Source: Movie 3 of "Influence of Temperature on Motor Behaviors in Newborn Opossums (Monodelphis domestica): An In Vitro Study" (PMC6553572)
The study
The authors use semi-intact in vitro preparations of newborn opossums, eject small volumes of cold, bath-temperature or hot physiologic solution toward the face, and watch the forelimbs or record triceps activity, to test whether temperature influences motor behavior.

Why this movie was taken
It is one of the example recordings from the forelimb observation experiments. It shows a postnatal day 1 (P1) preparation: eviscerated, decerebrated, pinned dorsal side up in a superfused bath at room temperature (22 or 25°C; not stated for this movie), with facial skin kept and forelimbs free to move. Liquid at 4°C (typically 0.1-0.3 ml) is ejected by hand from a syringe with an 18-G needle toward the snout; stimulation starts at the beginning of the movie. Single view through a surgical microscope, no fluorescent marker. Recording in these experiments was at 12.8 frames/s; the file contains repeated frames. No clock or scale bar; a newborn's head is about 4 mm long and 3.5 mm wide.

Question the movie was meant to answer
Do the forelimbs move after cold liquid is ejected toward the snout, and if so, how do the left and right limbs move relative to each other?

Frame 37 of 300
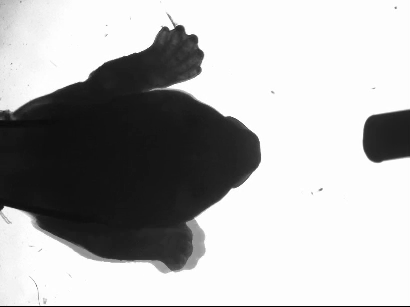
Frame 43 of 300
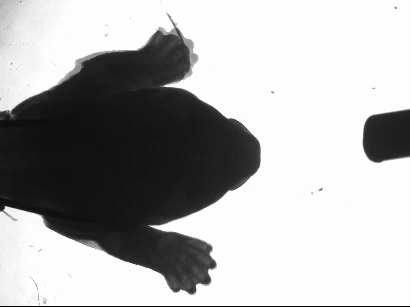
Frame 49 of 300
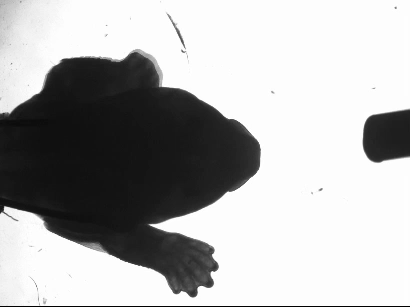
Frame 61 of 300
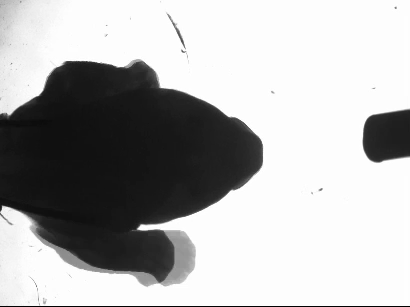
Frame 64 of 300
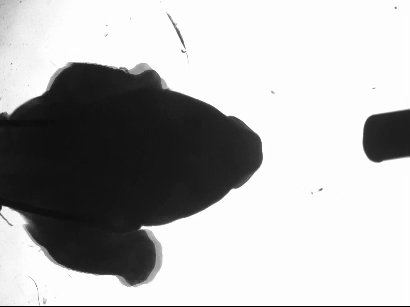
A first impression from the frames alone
Left extension ends when the right limb reaches, whether the left hold is short or long. Seen: the left limb holds its first extension briefly (about frames 31-40) and its second about three times longer (about frames 73-110). Both times it is released only as the right elbow opens and the right paw swings clear of the head (frames 40-43 and 111-112). Inference: a fixed left timer would not predict this. It suggests that right extension, or the right-side command behind it, triggers the left release through commissural or sensory coupling. The reverse link looks looser: left reaches accompany the first two right withdrawals with variable lag, and none follows the third (after about frame 151). Only two handoffs are available, so chance remains possible.

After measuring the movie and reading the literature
Left paw lets go as right paw reaches
In one newborn opossum preparation splashed with cold liquid, the left paw dropped its reach as the right arm finished opening, in two of two handoffs after a short and a long hold, which ordinary left-right alternation in a slowing bout would also give.

What could not be tested comes first. The idea that right extension triggers left release needs muscle recordings, a blocked limb, or many trials. The files offer one bout with two handoffs; the other cold movie would not decode.

A newborn opossum crawls to the teat with alternating forelimbs, and a cold puff can evoke that pattern in vitro. The first reader saw the left arm end its reach only as the right arm opened, after a short hold and again after a long one.

The image changes every third frame and many images blend two exposures, so timing is good to about 0.1 s, assuming the 30 frames/s inferred from Fig. 1B. The paw part holds in 2 of 2 handoffs: the right elbow is 90 % open at 39.1 and 109.4, and the left starts release at 39.7 and its paw drops at about 112. Left holds were 7.5 frames, then 23 by elbow or 41 by paw.

Three measurements go against the reading. In the second handoff the left elbow begins to creep at 95.5, no later than the right limb's first movement (97.0); some but not all of this is body shift. The lag is not constant: for that handoff it runs from -1.5 to 19.5 frames depending on the level chosen, and 20 by paw, against about 7-9 for the first. And the reverse link is not looser: right withdrawal to left reach lags by 8 frames at every level, though the third right withdrawal gets no left answer.

My reading is ordinary antiphase alternation in a bout that slows and stops. Right holds lengthen as well (about 16, then 39 frames), and the last right hold ends with no left reach, so a long hold needs no opposite-side trigger. Left and right traces are antiphase (r = -0.79, left later by about 0.3 s), but on two cycles one null gives 0.004, another 0.036, and the zero-lag correlation 0.098. Whether inhibition, limb feedback or a fading shared drive does it is inference. Independent decay of the left contraction is not excluded.

The bath-temperature control has no bout by the same tracker. The paper reports this alternation, and its Fig. 1B appears to show this bout with arrows at both handoffs; it already suggests a role for proprioceptive feedback. The extended data give rates, amplitudes and latencies only. Reciprocal inhibition as the basis of newborn alternation is in print (PMC3654212). What remains is a timing measurement on one bout.

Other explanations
1. Right extension, or its command, triggers left release, by commissural or sensory coupling, as something beyond symmetric alternation (about 12 %). For: both paw releases come at the end of right opening (right 90 % at 39.1 and 109.4; left at 39.7 and about 112). Against: second left elbow release starts at 95.5, before right 10 % at 97.0; lags run from -1.5 to 20 frames; right withdrawal to left reach is just as tight (8 frames).
2. Left contraction decays on its own with a cycle-by-cycle lengthening time, right coincidence by chance (about 10 %). For: the early slow creep; n = 2. Against: antiphase at every left reversal, r = -0.79. A single fixed timer is unlikely, since the holds differ at least 3-fold.
3. Mechanical coupling through trunk sway (about 3 %). For: snout shifts 1-3 px around reversals. Against: paw excursions of 45-70 px.
4. Repeated or blended frames (<1 %): they limit timing to 3 frames but cannot create the alternation.

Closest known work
Nearest: PMC6553572 (source, opened): the same bout and alternation, in text and Fig. 1B; no hold times or lags found.
PMC3654212 (opened, passages): newborn opossum forelimbs alternate, which requires reciprocal spinal inhibition; cites quantified in vitro alternation (Amalric et al. 2012, not opened, so it may already hold such timings). Same animal and principle; no handoff timing in the passages read.
PMC4746123 (opened, passages): snout pressure gives synchronous, non-rhythmic triceps bursts in similar preparations; no alternation.
PMC6879559 (opened, passages): neonatal mouse V3 commissural neurons affect contralateral extensor burst and cycle duration; different species, segment and method.
PMC4430237, PMC8136415, PMC11335407 (title and opening only): commissural alternation and sensory versus central coupling.
Left as new: only the hold times and lags of one bout.

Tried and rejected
A first tracker (farthest tip of the limb blob) was contaminated by the head outline and dropped. The ghost-layer paw lateral y was contaminated by a scratch in the dish and not used. I first read the half-way lags (7.0, 8.2, 8.0) as a constant 0.25 s delay with right leading; lags at other levels and on the paw rejected this. Checked: repeated and blended frames, dark versus ghost layer, body shift, null correlations, and the tracker on Movie 1.

